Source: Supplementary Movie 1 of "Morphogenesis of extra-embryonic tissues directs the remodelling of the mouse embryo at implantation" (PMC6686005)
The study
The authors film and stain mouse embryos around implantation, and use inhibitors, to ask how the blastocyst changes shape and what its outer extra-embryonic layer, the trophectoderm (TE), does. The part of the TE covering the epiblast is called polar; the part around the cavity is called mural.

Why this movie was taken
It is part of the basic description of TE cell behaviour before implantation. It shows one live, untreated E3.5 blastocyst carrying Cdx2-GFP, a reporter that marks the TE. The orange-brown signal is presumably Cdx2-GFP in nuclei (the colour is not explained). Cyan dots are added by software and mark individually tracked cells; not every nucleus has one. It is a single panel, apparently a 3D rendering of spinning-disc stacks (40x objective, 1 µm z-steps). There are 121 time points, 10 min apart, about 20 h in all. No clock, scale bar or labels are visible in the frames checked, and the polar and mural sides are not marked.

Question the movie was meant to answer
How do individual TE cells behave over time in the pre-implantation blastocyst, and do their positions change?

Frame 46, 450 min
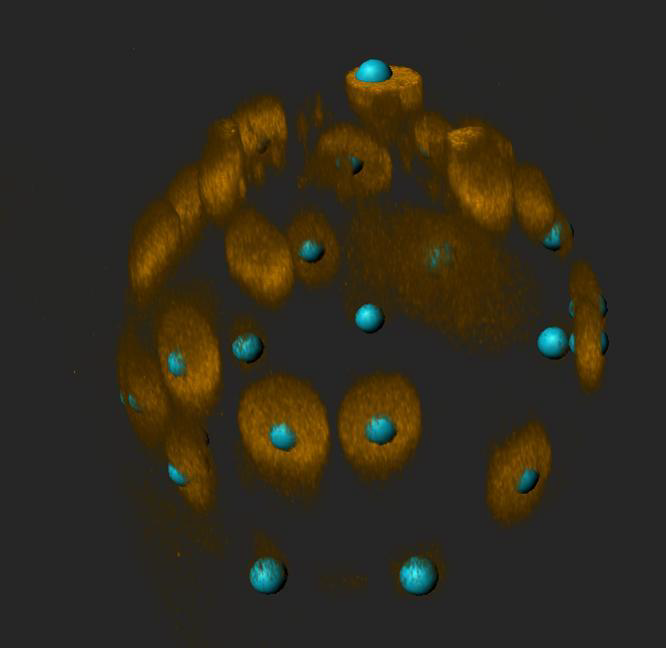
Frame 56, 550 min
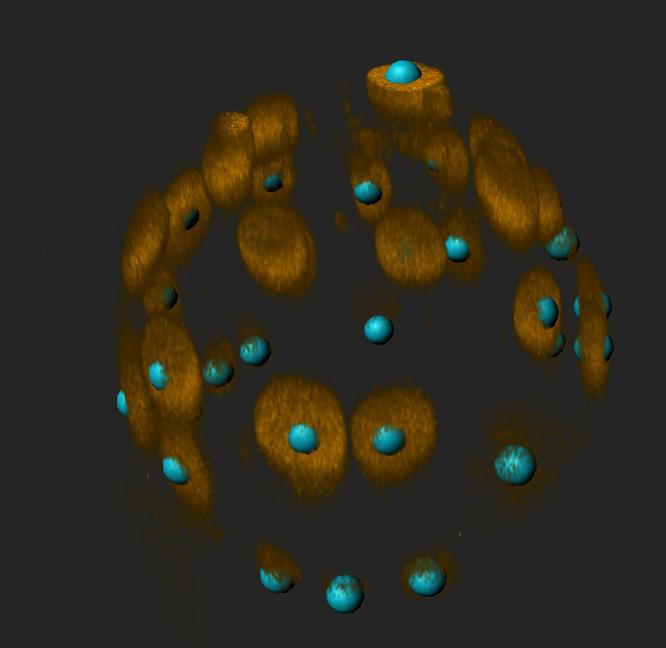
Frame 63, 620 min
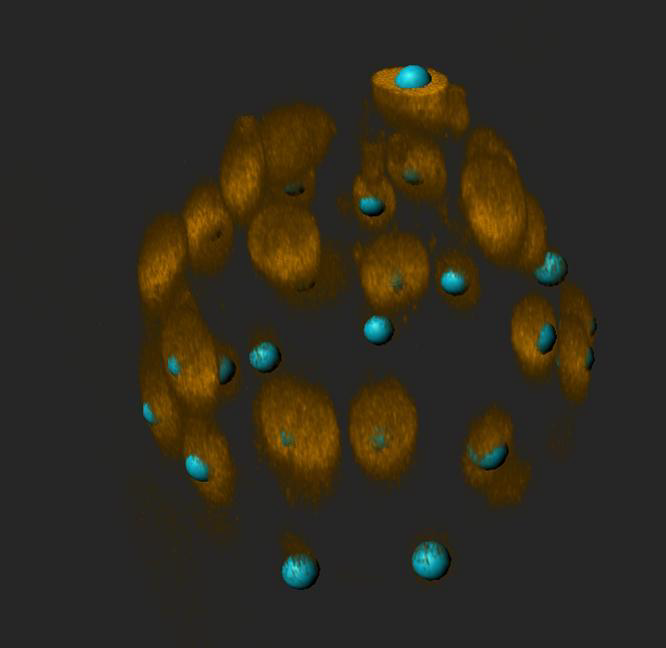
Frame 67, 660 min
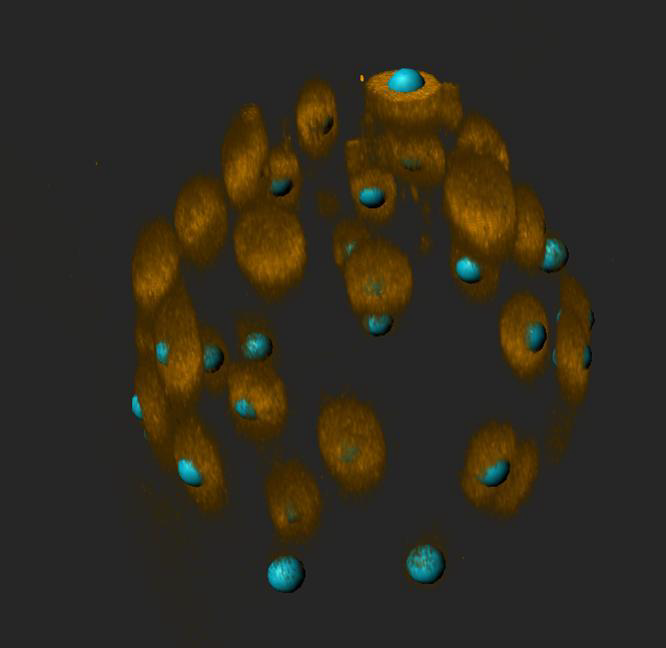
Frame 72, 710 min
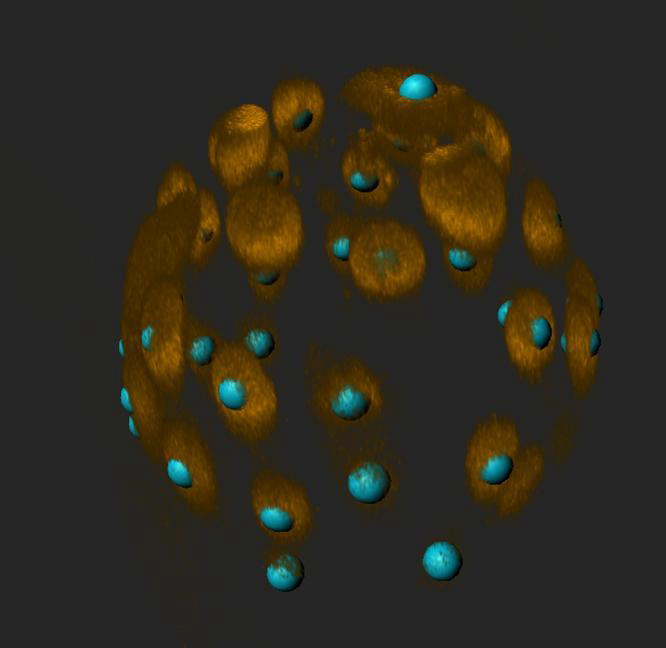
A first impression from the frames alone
Abrupt fluid losses tend to follow the end of mitosis, not its start. Seen: daughter nuclei first look compact at 430, 600, 820 and 1050 min, and the shell contracts in the next 10-min step each time (430-440, 600-610, 820-830, 1050-1060). The 720-730 loss follows daughters formed at 710 min, while another cell is still diffuse. Shells widen or hold while several cells are in mitosis. The notes asked whether mitosis loosens junctions but did not separate entry from exit. Inference: the weak moment may be cytokinesis, when daughters must build a new sealed junction. Against it: several exits (e.g. 500, 660, 850 min) have no immediate large loss, and losses at 160-180 and 320-330 min have no visible division, although the clipped cap and dim sparse end could hide one.

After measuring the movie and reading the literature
Some embryo deflations follow a just-finished cell division
In one filmed mouse blastocyst, five of eight sudden shrinkages of the fluid-filled shell began in the 10-minute step after an outer cell's daughter nuclei re-formed, always when the shell was wide, but most finished divisions (8 of 13 time points) were not followed by a shrinkage and no leak was imaged.

What is missing comes first. No second E3.5 nuclear film is available, divisions were not scored blind, and nothing here images a junction or escaping fluid. The claim therefore covers one embryo and timing only.

A blastocyst is a sealed ball of trophectoderm that pumps itself full of fluid. This one swells and collapses eight times in 20 h, moving inward on opposite sides each time, so the losses are real.

The first reader said losses come just after daughter nuclei look compact. All four claimed one-step cases hold, and a fifth, weak one (53>54) was added. I scored 14 mitoses, giving 13 exit frames. Five of eight collapses begin one 10-min step after an exit, where about one is expected: circular-shift p = 0.008 for the film and 0.014 in its division-rich part, weakening to 0.03 and 0.055 if the lag is chosen freely. Because divisions and collapses could both track size or cycle phase, I swapped each exit for frames of matched width (0.94 hits expected, p = 0.0007) or matched time since the last collapse (1.51 expected, p = 0.0055). Mitotic entries stayed at chance (1 hit, p = 0.63) and no single event carried the result.

Much also speaks against a simple rule. Eight of 13 exit frames had no collapse next. Collapses 18 and 34 have no visible division, and 74 fits only loosely. An automatic detector agreed at two of three thresholds, not the third, and shifting scores by a frame lowers hits to 3.6. Five of six wide-shell exits preceded a collapse against none of seven small-shell exits, but most small-shell exits came just after a collapse, so size and recent emptying cannot be told apart. That split was found after looking.

Why it happens is untested. A leak while daughters seal their new border fits, at about 0.4; size alone, chance, or a leak begun at entry remain open.

In the parts of the source paper checked (text by keyword, Fig. 1, Supplementary Fig. 1, supplementary text, review file), the film serves cell flow, not cavity size. The nearest paper opened, a review, describes blastocyst oscillations and tension-driven junction rupture. From memory, Chan et al. 2019 tie collapse to mitotic entry at a critical size; I could not open it. What may be new is only the phase. The deciding test is blind scoring in many E3.5 films with size preset as a covariate, then 1-min ZO-1 and cavity-dye imaging.

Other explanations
1) Size threshold alone, divisions coincidental (0.2). For: collapses start at 474-512 px; 18 and 34 lack a visible division. Against: frames of matched width give 0.94 hits, not 5 (p = 0.0007).
2) Chance or unblinded scoring (0.2). For: one embryo; free-lag p of 0.03-0.055; one of three automatic thresholds gives p = 0.083; jitter lowers hits to 3.6. Against: two automatic thresholds give p = 0.008; no single event carries the result.
3) Leak begins at mitotic entry or rounding and shows later (0.15). For: how I recall the published mechanism; 3 of 8 collapses at entry lags 6 and 7. Against: shell swells throughout the diffuse phase; entry delays are scattered; entries at lag 1 are at chance.
4) Reverse order or shared cause: stretch speeds exit, or contraction pulls daughters, without a leak (0.05). Against: onset follows compact daughters; hull area falls up to 18%, too much for one cell.
5) Rendering or stage artefact (under 0.02): inward movement on opposite sides.
The leading explanation holds about 0.4.

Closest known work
Nearest opened: PMC13571819 (Development review; passages read). Same: blastocyst volume oscillations (it cites Chan 2019 and Niimura 2003), and junction rupture and leakage beyond a tension limit. Different: the passages read give no timing against mitosis. Left as possibly new: onset at the end, not the start, of a TE division.
PMC12043133 (passages read): collapses in Na+ imaging of mouse TE, attributed to possible pump inhibition; no mitotic timing in the passages seen.
PMC6912163 (opened by keyword): no match for mitosis, cytokinesis or collapse.
PMC6334947, PMC10546075, PMC6993169 (openings only): human collapse as a clinical marker.
Chan et al. 2019 (Nature): NOT opened, not found by search. From memory only, it links collapse at a critical lumen size to TE mitosis, described as entry. If right, the size-gated division link is already known and only the phase differs.
Nine searches found no report of collapse tied to mitotic exit, in openly licensed text only.

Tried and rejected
Mitotic entry as trigger: at chance at lag 1 (p = 0.63). Slower swelling during mitosis: 0.64 versus 0.76% per step, not tested for significance. Hidden divisions before 18 and 34: enlarged strips of cap, left and right show none finishing; before 34 none, and a left-flank cell turns diffuse only afterwards (37-38). One dominating event: leave-one-out keeps 4 of 5. The Fisher test at width >=480 px (p = 2e-5) ignores autocorrelation and is not relied on. First automatic run returned nothing; a lighter one was run. Other movies: no collapses found, so neither repeat nor negative control. A faint far-right cell near 105 left unscored.

